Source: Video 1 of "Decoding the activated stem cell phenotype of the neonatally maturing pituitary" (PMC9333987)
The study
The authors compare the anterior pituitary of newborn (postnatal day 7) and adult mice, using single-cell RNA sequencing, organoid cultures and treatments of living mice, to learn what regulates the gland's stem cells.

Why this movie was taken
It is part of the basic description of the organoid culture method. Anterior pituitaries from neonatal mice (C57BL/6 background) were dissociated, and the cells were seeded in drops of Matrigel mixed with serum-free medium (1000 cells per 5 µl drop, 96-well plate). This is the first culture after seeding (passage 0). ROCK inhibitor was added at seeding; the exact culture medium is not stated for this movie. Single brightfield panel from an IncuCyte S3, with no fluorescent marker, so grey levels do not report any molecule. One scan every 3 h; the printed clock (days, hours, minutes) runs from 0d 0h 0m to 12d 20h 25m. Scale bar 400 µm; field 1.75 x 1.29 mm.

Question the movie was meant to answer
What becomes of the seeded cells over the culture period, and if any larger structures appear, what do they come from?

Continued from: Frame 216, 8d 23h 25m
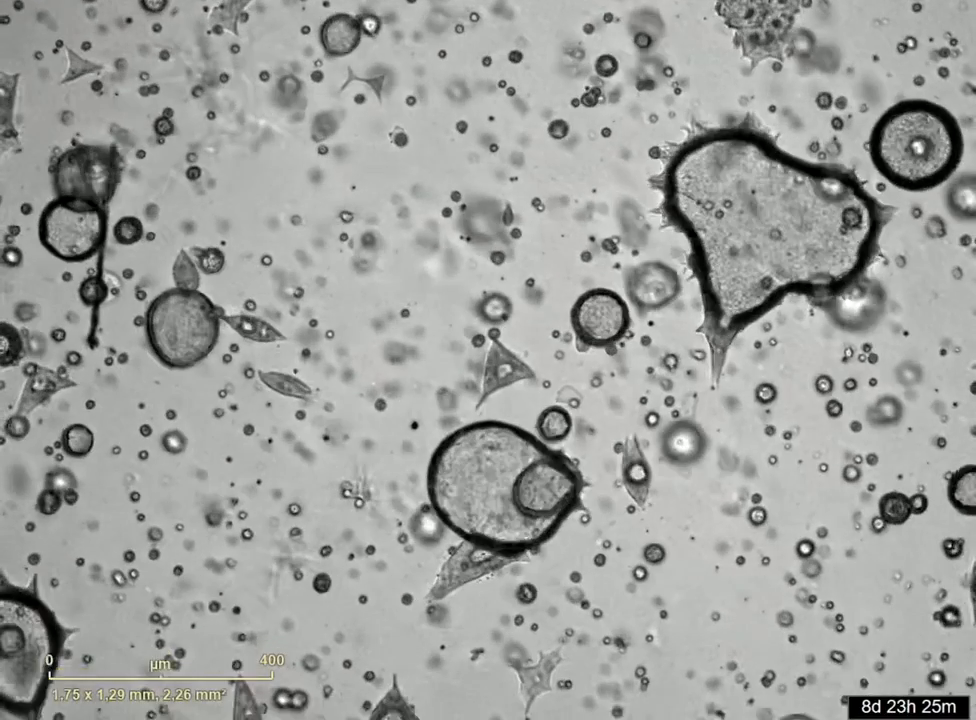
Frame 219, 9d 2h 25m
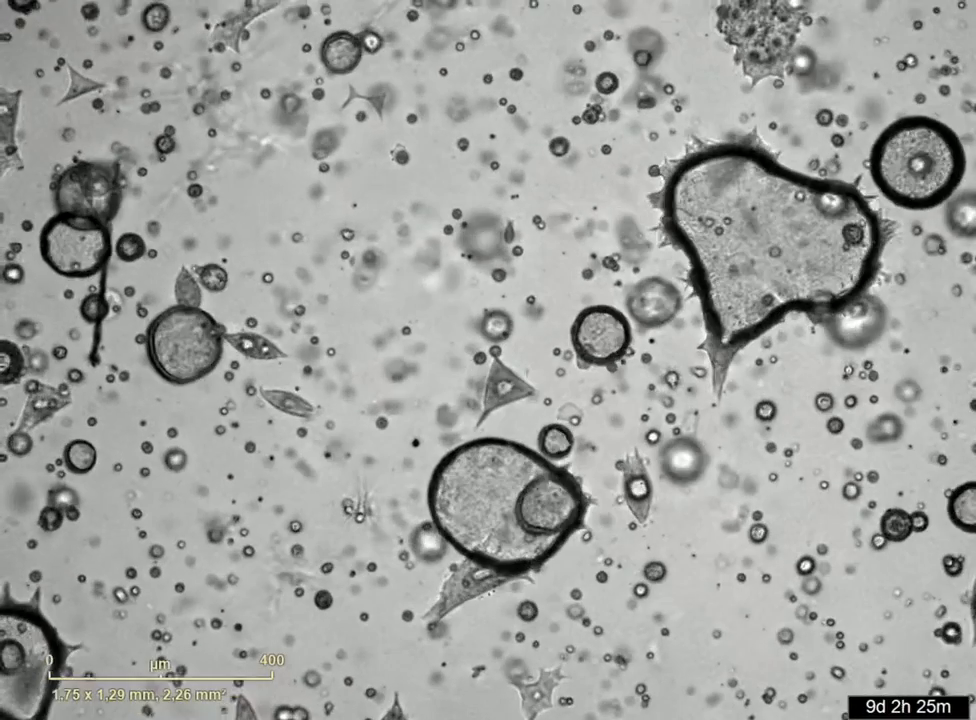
The large organoid keeps remodelling its grip on the gel while slow inflation continues. Over these 3 h, in nearly matched focus, its mean diameter gains about 1.5%, the joined pair's about 1.5% and the neighbouring smooth cyst's 2–3%. Each step alone is within error, but all go the same way as in the preceding scans, so fluid entry probably still slightly exceeds leakage. On the outer flank, one blunt point about 40 µm long now looks like a fan of fine spikes. Short spikes are also clearer at the nearby corner and along the lower opposite flank. That suggests fresh protrusions or division of existing ones, although slightly sharper focus may reveal spikes already there. The drawn-out tip keeps its length.

The third neighbour's slit is little changed, so its narrowing has slowed or paused, and the separate cyst at the joined pair's end keeps its outline. Clearings persist in the triangular body and nearby spindle, consistent with small lumens, but they do not obviously enlarge. Most single cells remain unchanged.

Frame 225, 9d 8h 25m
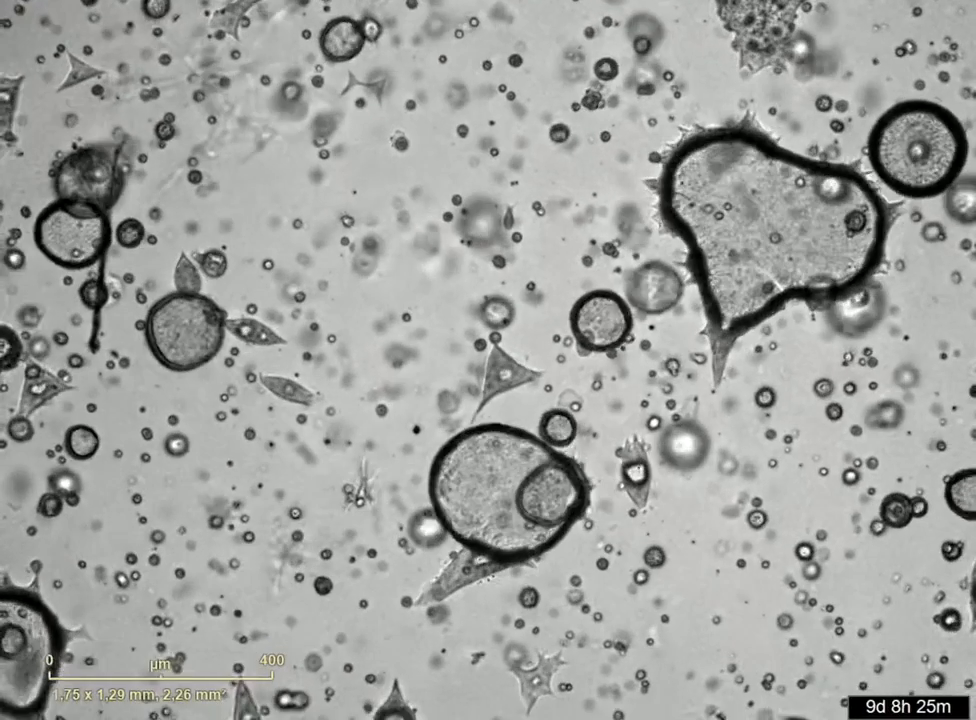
The hollow structures keep inflating slowly while their grip on the gel is rearranged. In near-matched focus, the large organoid's mean diameter gains about 3% over 6 h, the joined pair's about 2% and the neighbouring smooth cyst's about 5%, and two smaller cysts gain perhaps 8%. The change is seen in several separate structures, which fits continued fluid secretion, although a slight focus difference could add to it.

On the large organoid's outer flank, the fan of fine spikes seen at 9d 2h is gathering into one tapered point. A sharper point also stands out on the opposite flank. The spikes therefore seem to regroup within hours, more like actin-driven protrusions than cells leaving for good.

The third neighbour's slit has narrowed to a bright pocket under 20 µm long but is not closed, and its free tip reaches slightly farther, as when the side tip emptied. Meanwhile the spindle on the joined pair's other side shows a larger, sharper clearing and more prongs, strengthening the case for a lumen. Most single cells remain unchanged.

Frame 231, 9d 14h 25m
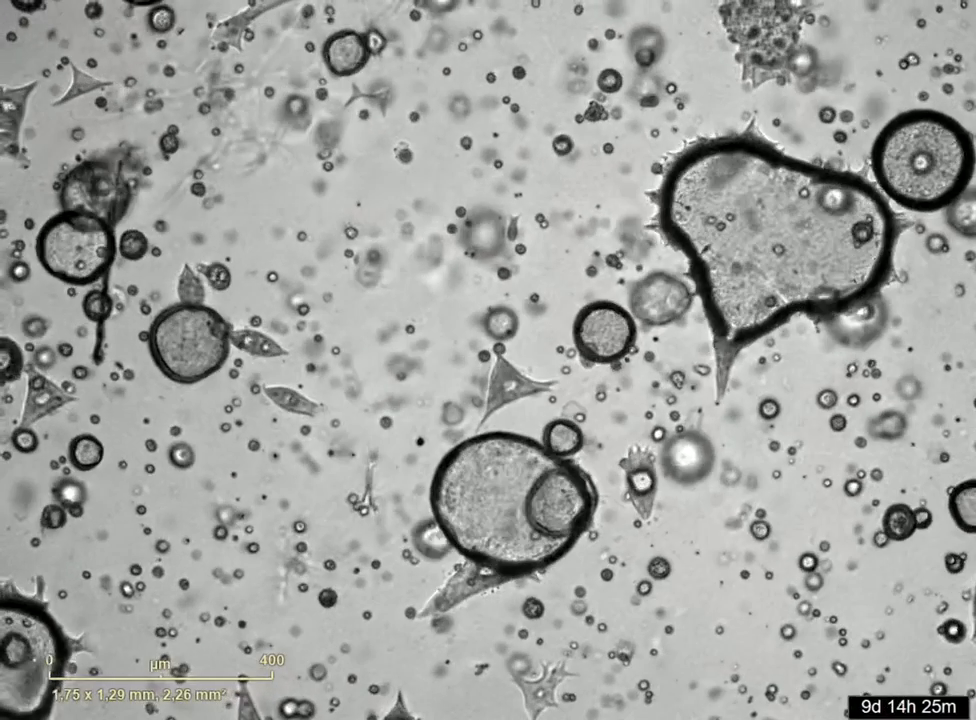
The organoids keep inflating slowly while their protrusions are continually rebuilt. In similar focus, the smooth cyst beside the large organoid widens by about 5%, and the joined pair and the large organoid by about 3% each. Continued fluid secretion fits best. The smooth cyst overlapping the pair's end stays sharply bounded, so it remains separate.

On the large organoid's outer flank, the single tapered point seen at 9d 8h has given way to two shorter spike groups, so gathering was a passing state. Meanwhile the fringe at the upper corner has sharpened into one point. The drawn-out tip loses its basal side spike and may be slightly longer. Such turnover favours actin-based protrusion by cells that stay in the wall.

A small branched body near the joined pair becomes slender, suggesting a motile, possibly mesenchymal cell. Next to one of the smaller cysts, a round body loses its smooth outline. It may be collapsing, though it lies out of focus. Most single cells remain unchanged.

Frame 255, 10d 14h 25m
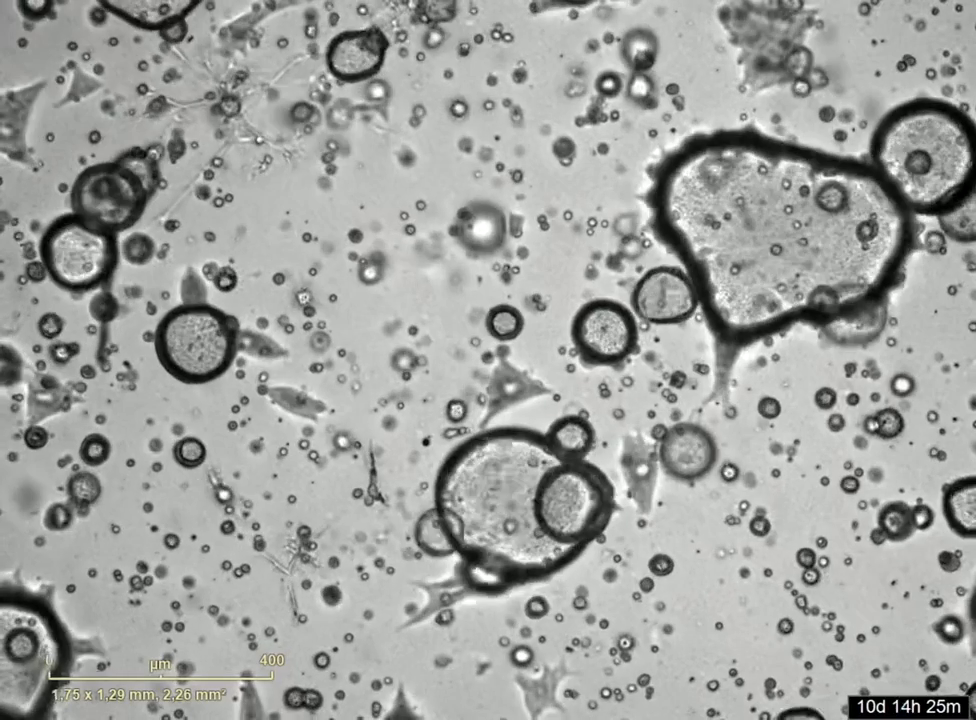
The large organoid is still inflating but begins to slow, and lumen pressure smooths its outline. Its mean diameter grows about 5% in the 9 h to 9d 23h, then only about 4% in the next 15 h. The outer flank advances most, the hollow beside it flattens, and by 9d 23h the wall meets the neighbouring smooth cyst, which itself widens by about 15% in the whole interval. Both lumens stay separate. Rising wall tension, leakage or pressing against the cyst could each slow the growth. Most outer-flank spikes shrink or disappear into the advancing wall, though defocus exaggerates this; the drawn-out tip persists.

The third neighbour is refilling. The slit at its base, never fully lost, widens from about 9d 17h and becomes an oval pocket about 50 µm long, while its free end splits into prongs. Its narrowing was therefore reversible, probably through renewed secretion. The separate cyst overlapping the pair also swells, still sharply bounded.

The body I suspected of collapsing now appears as smooth overlapping cysts, so that reading was wrong. The nearby spindle keeps its bright clearing through the focus shift, which supports a lumen, though defocus brightens it. Long, thin branching cells are clearer, possibly mesenchymal. Most single cells remain unchanged.

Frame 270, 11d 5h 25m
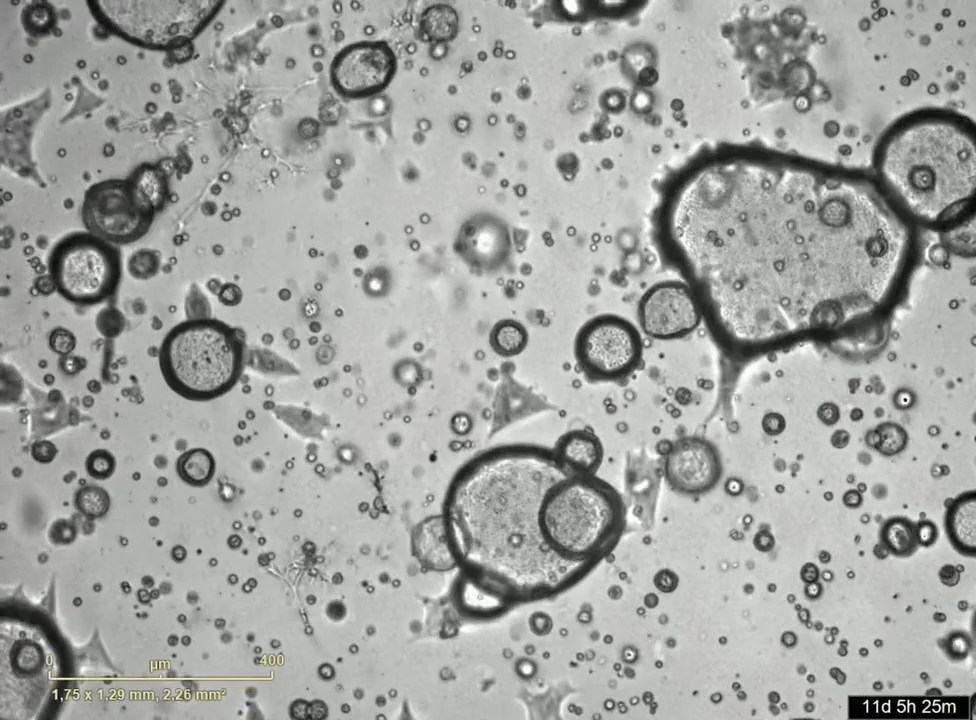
Inflation of the large organoid has almost stopped: it gains about 2% and stays near 480 µm wide, so fluid entry and wall tension are probably near balance. Its wall renews its grip on the gel: short spikes line the outer flank again and stand out more clearly at the upper corner. They had therefore been lost only temporarily, or were partly hidden by defocus. The neighbouring smooth cyst still widens by about 6% and the joined pair by about 4%, so the halt is not shared by all.

The third neighbour keeps refilling. Its basal pocket becomes a fuller, dark-rimmed cavity, while its long free process shortens by about a third, mostly between 10d 20h and 11d 2h. It lengthened as the lumen emptied, so refilling may draw wall cells back around the fluid, although loss of adhesion at the tip is possible. The separate cyst overlapping the pair rounds but stays sharply bounded.

One small cyst below the left-hand group widens from about 55 to 65 µm and clears inside, so smaller structures are still hollowing. The slender branched cell now looks beaded, possibly fragmenting, which weakens the motile-cell reading. Most single cells remain unchanged.

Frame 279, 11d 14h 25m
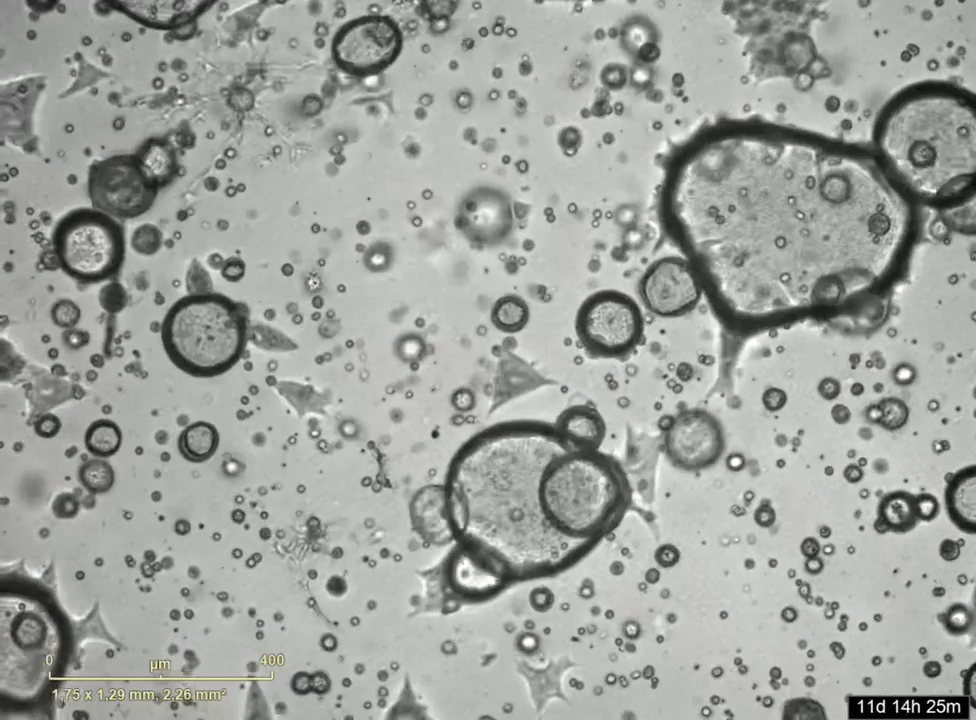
The largest organoids stay near their size limit while their walls rebuild their hold on the gel. In nearly matched focus, the large organoid and the joined pair change by no more than about 2%. On the large organoid's outer flank and upper corner, the even fringe of short spikes gives way to fewer, sharper points, again suggesting actin-based protrusions that regroup.

The joined pair's far end already carried a short point facing the neighbouring spindle. At 11d 8h a thin link runs from it, and by 11d 11h this has lengthened into a clear thread toward the spindle, whose lower prong has also lengthened; both persist. The two bodies are probably adhering or pulling on shared matrix, though overlap in depth is possible, as it is for the separate cyst lying across the same end.

The third neighbour's basal lumen stays full, and its process stops shortening. A small left-hand cyst widens from about 50 to 65 µm, so inflation continues in younger structures. The beaded cell stays in place, more like a dead remnant than a motile cell. Most single cells remain unchanged.

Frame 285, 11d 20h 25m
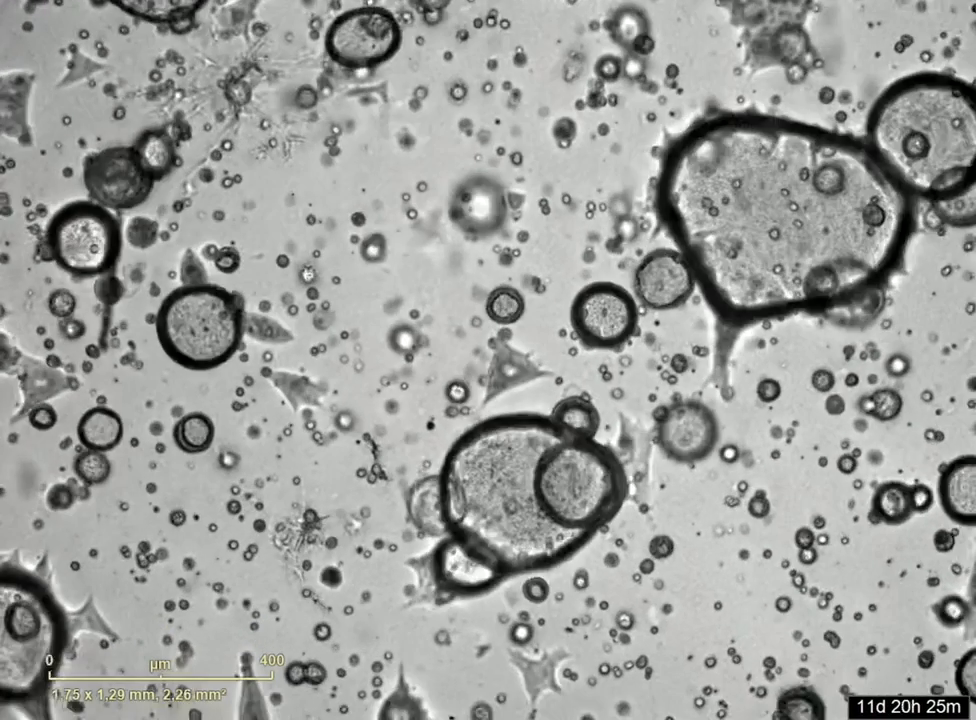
The link suspected last time between the joined pair and the neighbouring spindle gives way, while most large lumens stay at constant size. The pair's far end is still drawn toward the spindle at 11d 17h. By 11d 20h it is round again and the spindle's long lower prong can no longer be made out. The contact was therefore brief, or the prong only overlapped in depth, so it should not be read as lasting adhesion. Released tension in the shared matrix would let lumen pressure round the wall.

The large organoid and the pair change by no more than about 1–2%, suggesting that fluid entry and wall tension remain near balance. The large organoid's spikes keep regrouping. Its drawn-out process holds its length, with a separate round cell lying beside its tip.

One small left-hand cyst widens steadily from about 65 to 80 µm, while the similar cyst beside it does not, so inflation now differs between individual young structures. Most single cells remain unchanged.

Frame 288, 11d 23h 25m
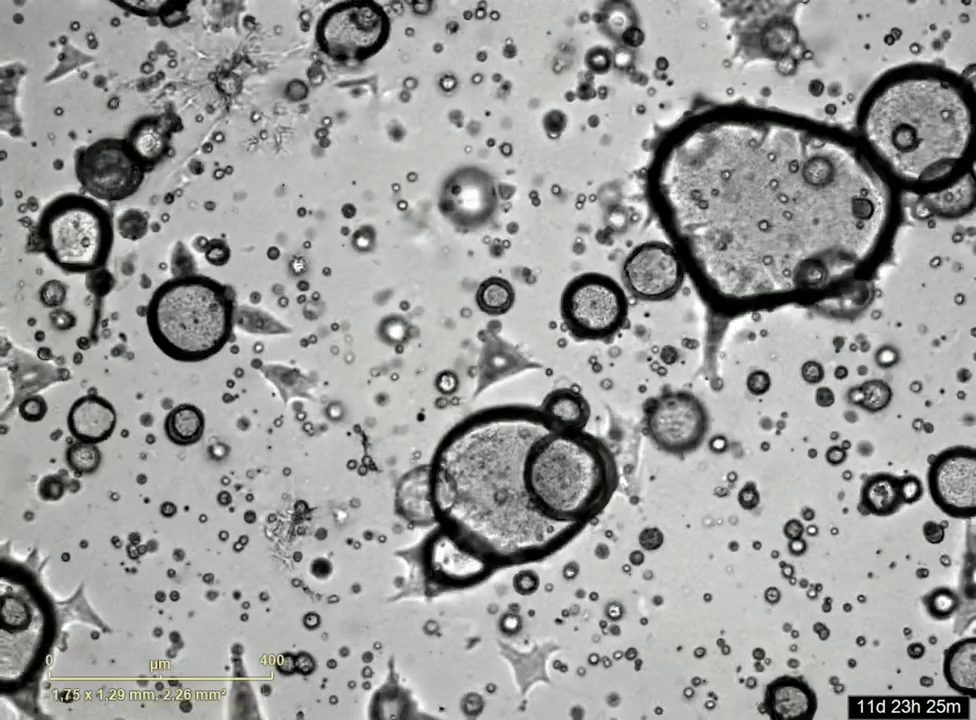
The culture is close to a standstill over these 3 h, with the large organoids holding their volume and only the fastest young cyst still visibly inflating. The large organoid, the joined pair and the smooth cysts beside the large organoid all change by no more than about 2%, within error, as expected if fluid entry is still roughly matched by wall tension and leakage. The pair's far end stays round, which supports release of the earlier pull toward the spindle, and the separate cyst overlapping it remains sharply bounded.

The small left-hand cyst that was widening gains only a few µm, to roughly 85 µm, and its rim looks thinner. Stretching of its wall by continued secretion would fit, although a slight focus shift could add to it. The similar cyst nearby stays the same size.

Some of the large organoid's short spikes change shape, but its drawn-out process keeps its length, so this anchor outlasts the finer protrusions. Most single cells remain unchanged.

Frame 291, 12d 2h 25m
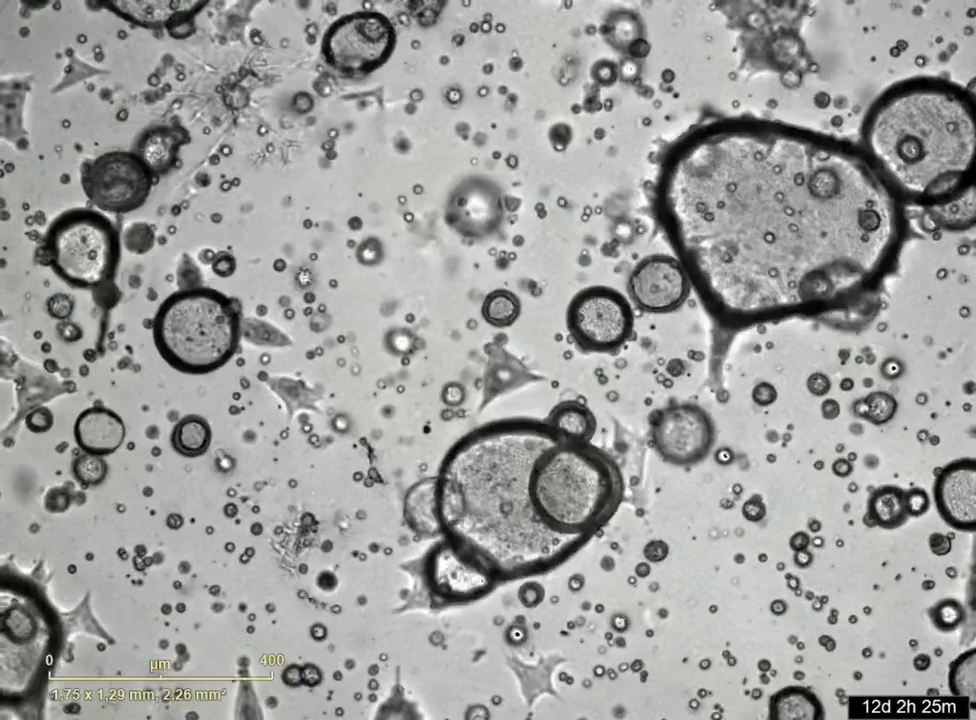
The culture remains in near-steady state for another 3 h, with fluid entry probably still roughly matched by wall tension and leakage. The large organoid, the joined pair and the smooth cysts beside the large organoid keep their diameters within about 2%. The separate cyst overlapping the pair stays sharply bounded, and the third neighbour's lumen and process hold their form. Thinner walls here reflect focus, not stretching.

The fast-growing left-hand cyst is again the exception, reaching roughly 90 µm while the similar cyst nearby does not change. The step is near measuring error, but it continues the earlier trend and fits ongoing secretion.

Fine points stand out more clearly on the large organoid's inner and outer flanks, so its wall still grips the gel, though sharper focus may explain much of this. The drawn-out process keeps its length. Most single cells remain unchanged.

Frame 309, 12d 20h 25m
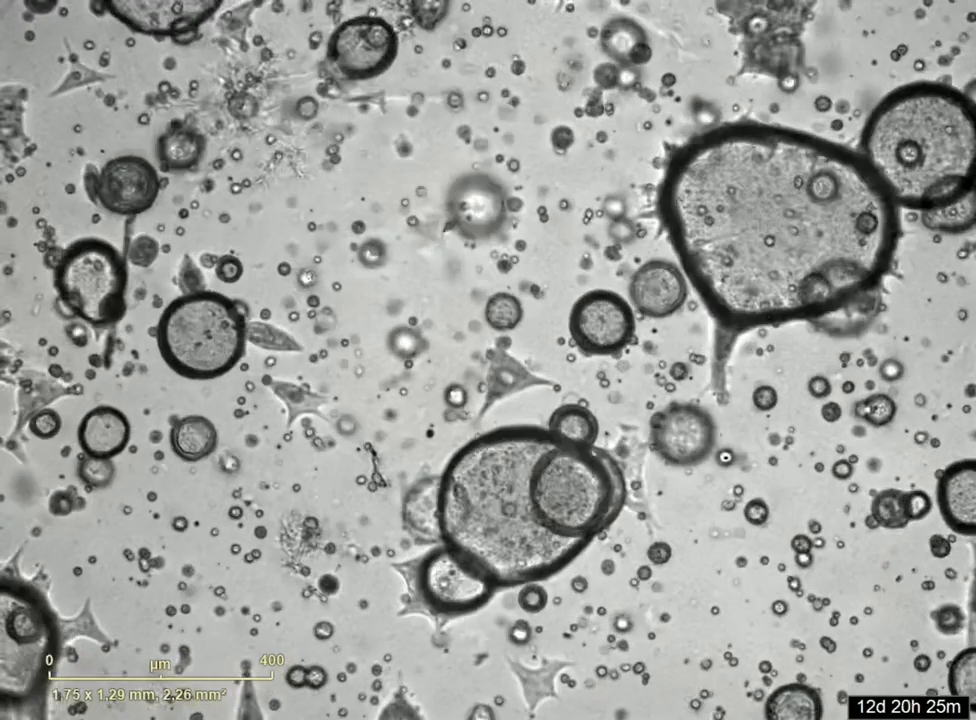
The largest organoid is slowly losing volume, so leakage or wall contraction now probably outweighs its fluid secretion. Its mean diameter falls by about 3–4% in these 18 h, mostly after 12d 11h, and by about 5% from its peak near 11d 8h, while the joined pair and the neighbouring smooth cyst stay within about 1%. The steady trend and these neighbours argue against a focus effect. Its process and spikes persist, so it remains anchored.

A left-hand cyst moves instead of growing. It shifts about 40 µm away from the dark cyst above it, mostly after 12d 8h, becoming pointed toward a round body on its far side and then pushing out short spikes there. The wall may be pulling itself along by gripping the gel, although pushing by neighbours is possible. The straight strand exposed between the two cysts is the inert fibre present since seeding, not a cell process. The third neighbour's lumen no longer enlarges.

Over the culture, a minority of seeded bodies became hollow, mainly by growth in place. Two founders joined on the first day, two hollow bodies fused later, and the largest began as a cluster. Without a marker, stem-cell and clonal origin remain unproven.

